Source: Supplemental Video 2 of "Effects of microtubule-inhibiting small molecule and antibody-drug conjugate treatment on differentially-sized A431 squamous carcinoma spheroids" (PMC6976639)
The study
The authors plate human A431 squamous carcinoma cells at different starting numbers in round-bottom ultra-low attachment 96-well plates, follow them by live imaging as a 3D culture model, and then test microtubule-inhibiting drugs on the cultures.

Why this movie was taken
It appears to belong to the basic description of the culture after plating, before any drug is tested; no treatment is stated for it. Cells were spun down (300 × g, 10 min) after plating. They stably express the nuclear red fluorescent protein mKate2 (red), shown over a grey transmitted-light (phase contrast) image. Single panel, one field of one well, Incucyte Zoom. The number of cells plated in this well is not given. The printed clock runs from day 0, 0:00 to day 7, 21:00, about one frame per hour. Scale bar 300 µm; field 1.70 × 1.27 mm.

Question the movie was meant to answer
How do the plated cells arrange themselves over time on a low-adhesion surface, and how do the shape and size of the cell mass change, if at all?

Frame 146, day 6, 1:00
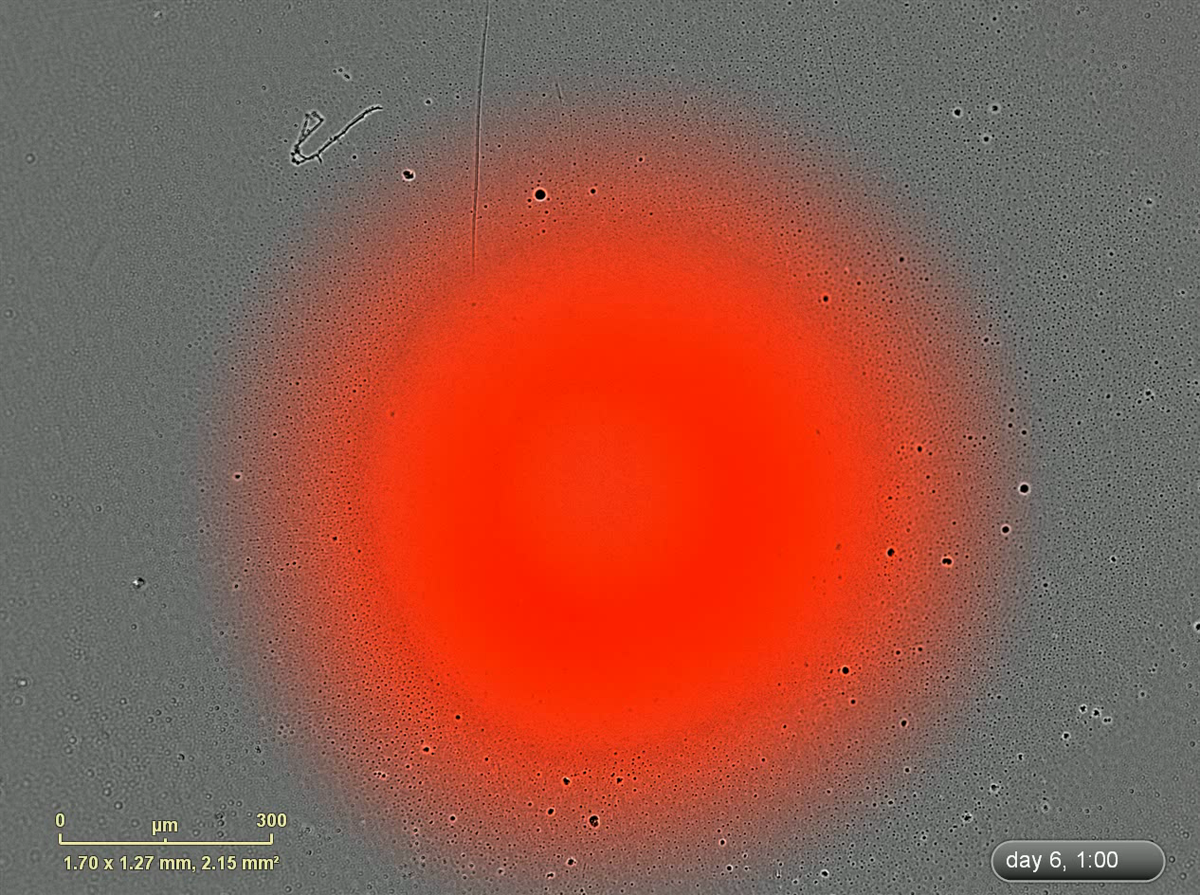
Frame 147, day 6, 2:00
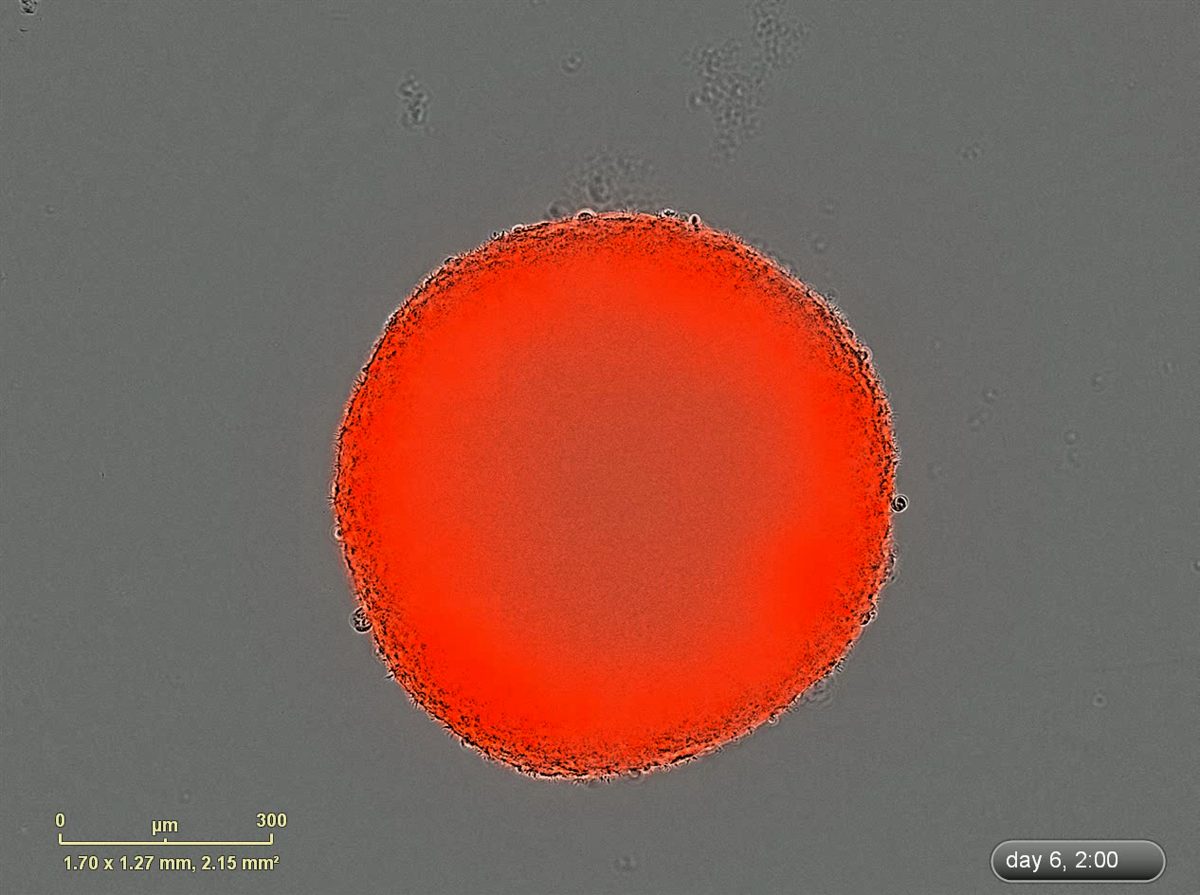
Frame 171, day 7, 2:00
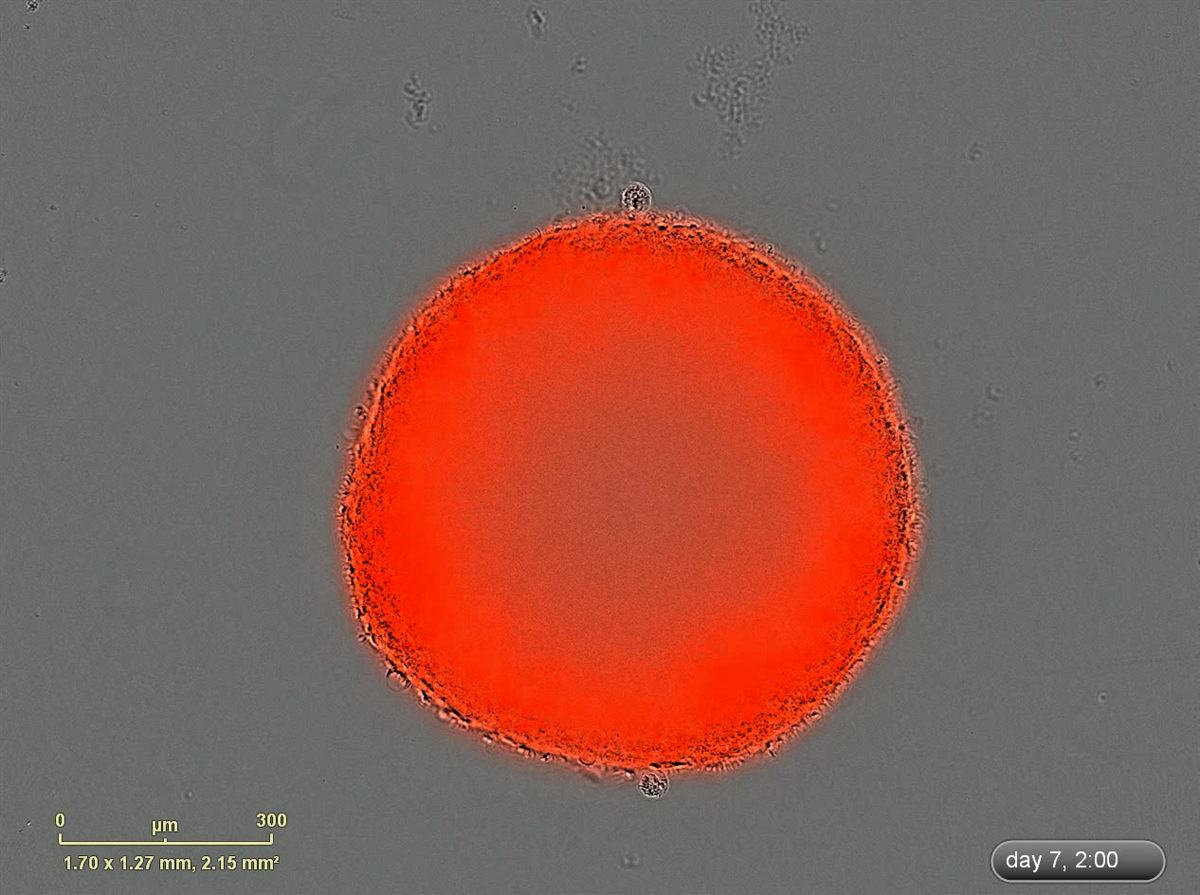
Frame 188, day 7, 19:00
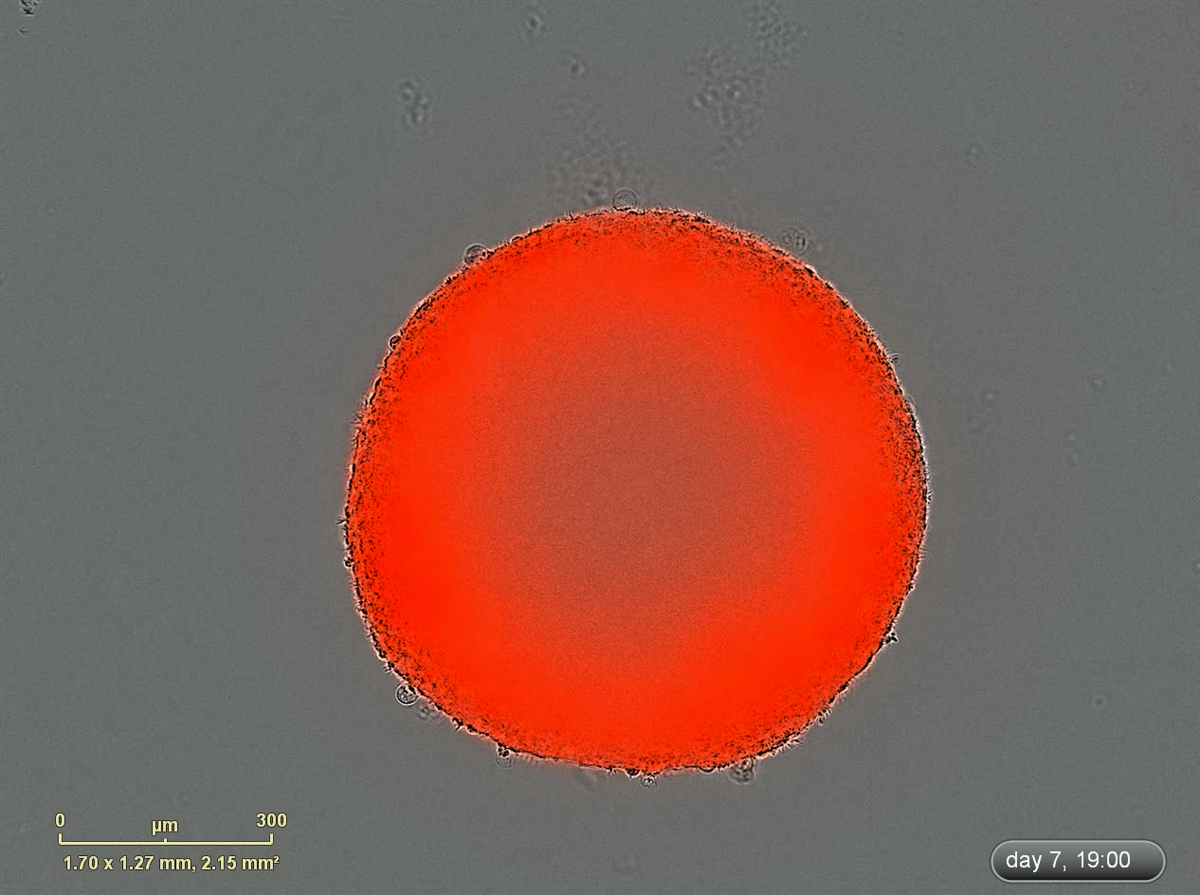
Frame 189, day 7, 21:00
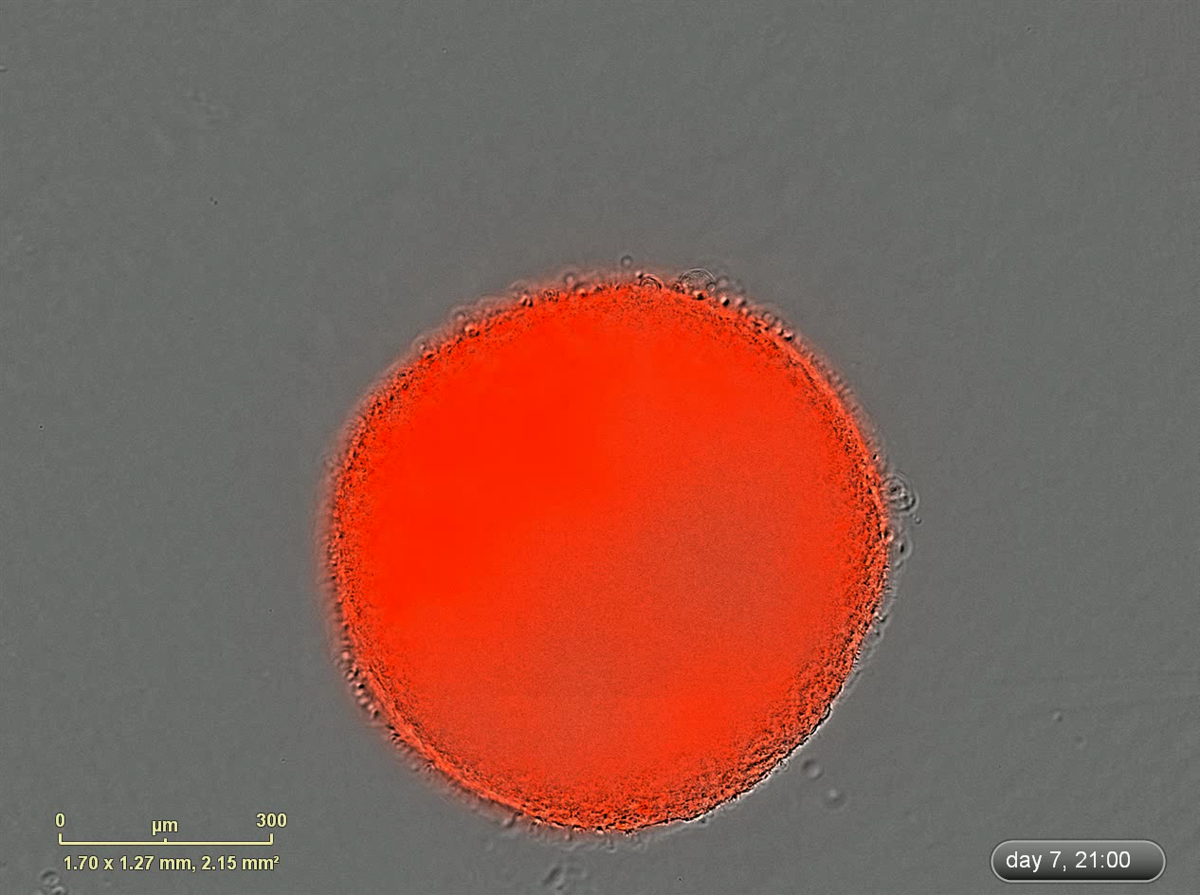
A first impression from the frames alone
The reporter-poor core largely vanishes when the spheroid changes orientation, suggesting the shell is not the same on all sides. Seen: a concentric pale core about 0.45 mm wide, stable for days, is replaced within two clock hours by a broad bright mKate2 sector and a fainter off-centre patch much brighter than the old core. The outline stays near-circular. Inference: re-expression over so large a volume in two hours is implausible, so the body probably tipped. A spherically symmetric shell around a central core would look almost the same from any angle, so the labelled layer was probably thinner or dimmer on the floor-facing side, or the body is flattened. The usual concentric-ring reading of a bottom-up image could then partly be a view of a poorly supplied underside rather than of a buried core, which would affect core measurements made by this kind of imaging.

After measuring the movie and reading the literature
Dark tumour-ball centre vanishes after plate is disturbed
One ball of cancer cells that had shown a dim centre from below for days looked mostly bright and lopsided in the single picture taken after its plate was apparently disturbed; it probably rolled, so its glowing layer was probably not the same on all sides, though which side differed, and why, was not tested.

What could not be tested comes first: there is no side view, no measure of the roll, no marker of oxygen or death, and only one picture after the event. The sister movie, disturbed at the same time, had almost no core to lose.

What is seen is solid for this one spheroid. From day 3 to day 7 the middle of its image slowly loses red nuclear signal, until at day 7, 19:00 the centre is at about half the overlay signal of the shell, in a concentric pattern. The next picture, at 21:00, has a bright sector at upper left, a bright centre and a dimmest spot 0.44 radii off centre, much brighter than the old core. Among 94 in-focus frames the centre never otherwise steps by more than 8 units; here it steps by 81. Mild blur keeps the core, and background and halo hardly change.

The setting points to handling. The clock skips a scan, debris is gone, a plate scratch and the spheroid have shifted, and the sister spheroid shifts at the same clock time. Rolling is the natural reading, and the first reader's geometry holds: a round body with a concentric core would look the same after rolling. So the labelled layer is uneven, the body is not a sphere, or both.

Several results go the other way, or limit this. The outline stays near-circular (axis ratio 0.955) and loses 3.2% of area, so strong flattening is not shown. The sister spheroid's pattern barely changes. One-sidedness of the same size builds up slowly in two drug movies without such a jump. The scratch match is moderate and another mark did not match. A gas-permeable floor did not by itself prevent necrotic cores elsewhere.

The claim that poor supply at the floor thins the underside is therefore a guess. The three drug movies start almost coreless and later show darker centres, but growth or the drug explains that too.

The paper treats the spheroids as spheres and does not report the jump in what I read, yet its panels show off-centre cores in other wells. A flat underside hidden from below is already known for another aggregate type. What is left as new is one live case in which an apparent core depends on how the spheroid lies. Imaging gently turned spheroids from the side would decide it.

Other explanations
1. Flattened body with an ordinary central core, tipped (about 35%). For: a flat underside, hidden from below, was found by light-sheet in another low-attachment aggregate (PMC8036410); MOESM6 starts with a straight side. Against: axis ratio 0.955 and only 3.2% less area.
2. Near-round body whose labelled layer is thinner or dimmer on the old underside, including a core that sits low (about 40%). For: the pattern changes completely while the outline barely does. Against: no side view, one picture.
3. Irregular core or shell with no relation to the floor (about 10%). For: eccentric cores in other wells; slow one-sidedness in MOESM4 and MOESM6. Against: the core was centred from below for days (offset below 0.07R).
4. Reporter brightens through re-oxygenation, cooling or pH change on handling (about 8%). For: GFP needs oxygen for its chromophore (PMC3439463); MOESM2's core rises slightly too (+11). Not tested here. Against: it should be roughly centred and should not dim part of the shell.
5. Focus, exposure or display scaling (about 4%). For: gross blur can remove the core; the overlay is saturated. Against: halo, edge and background checks.
6. Different spheroid or well (about 3%). For: the scratch match is moderate and a second mark did not match. Against: similar size, continuous clock, sister movie jumps too.

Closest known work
Nearest: PMC8036410 (opened). Light-sheet imaging of lymphoma aggregates in ultra-low-attachment plates showed a flat underside from day 1, although 2D images scored near-spherical. Same: the view from below hides non-sphericity on the floor side. Different: other cells, no tipping event, uniform Ki67. Left as new here: one live event in which an apparent core seen from below largely disappears after disturbance.
Others: PMC6127169 (opened), theory of oxygen in ellipsoidal spheroids; non-concentric cores suggest a warped body or off-axis section; no floor effect, no live data. PMC6627619 (opened), a gas-permeable floor improved spheroid growth, though necrotic cores still formed at day 3 on it without beads, which speaks against floor supply as the sole cause of a core; no floor-side rim reported in the passages read. PMC3439463 (opened), oxygen dependence of GFP; bears on rival 4. PMC4909318 (opening only), ellipsoid fitting of light-attenuated stacks.

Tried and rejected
Focus: mild blur keeps the core; gross blur removes it but adds a wide halo. Exposure or background shift as sole cause. Different well: unlikely from scratch and size, but the match is moderate. Debris matching failed across the jump (correlation 0.07-0.11) though it gave 0.86 between frames 180 and 186, as expected if the debris moved. An earlier comparable jump: none among in-focus frames from 60 on. Re-forming of a core after handling as a finding: rejected as untestable, since no movie has pictures both before and long enough after. Ten literature searches gave no title or opening about a one-sided reporter layer toward the well floor.

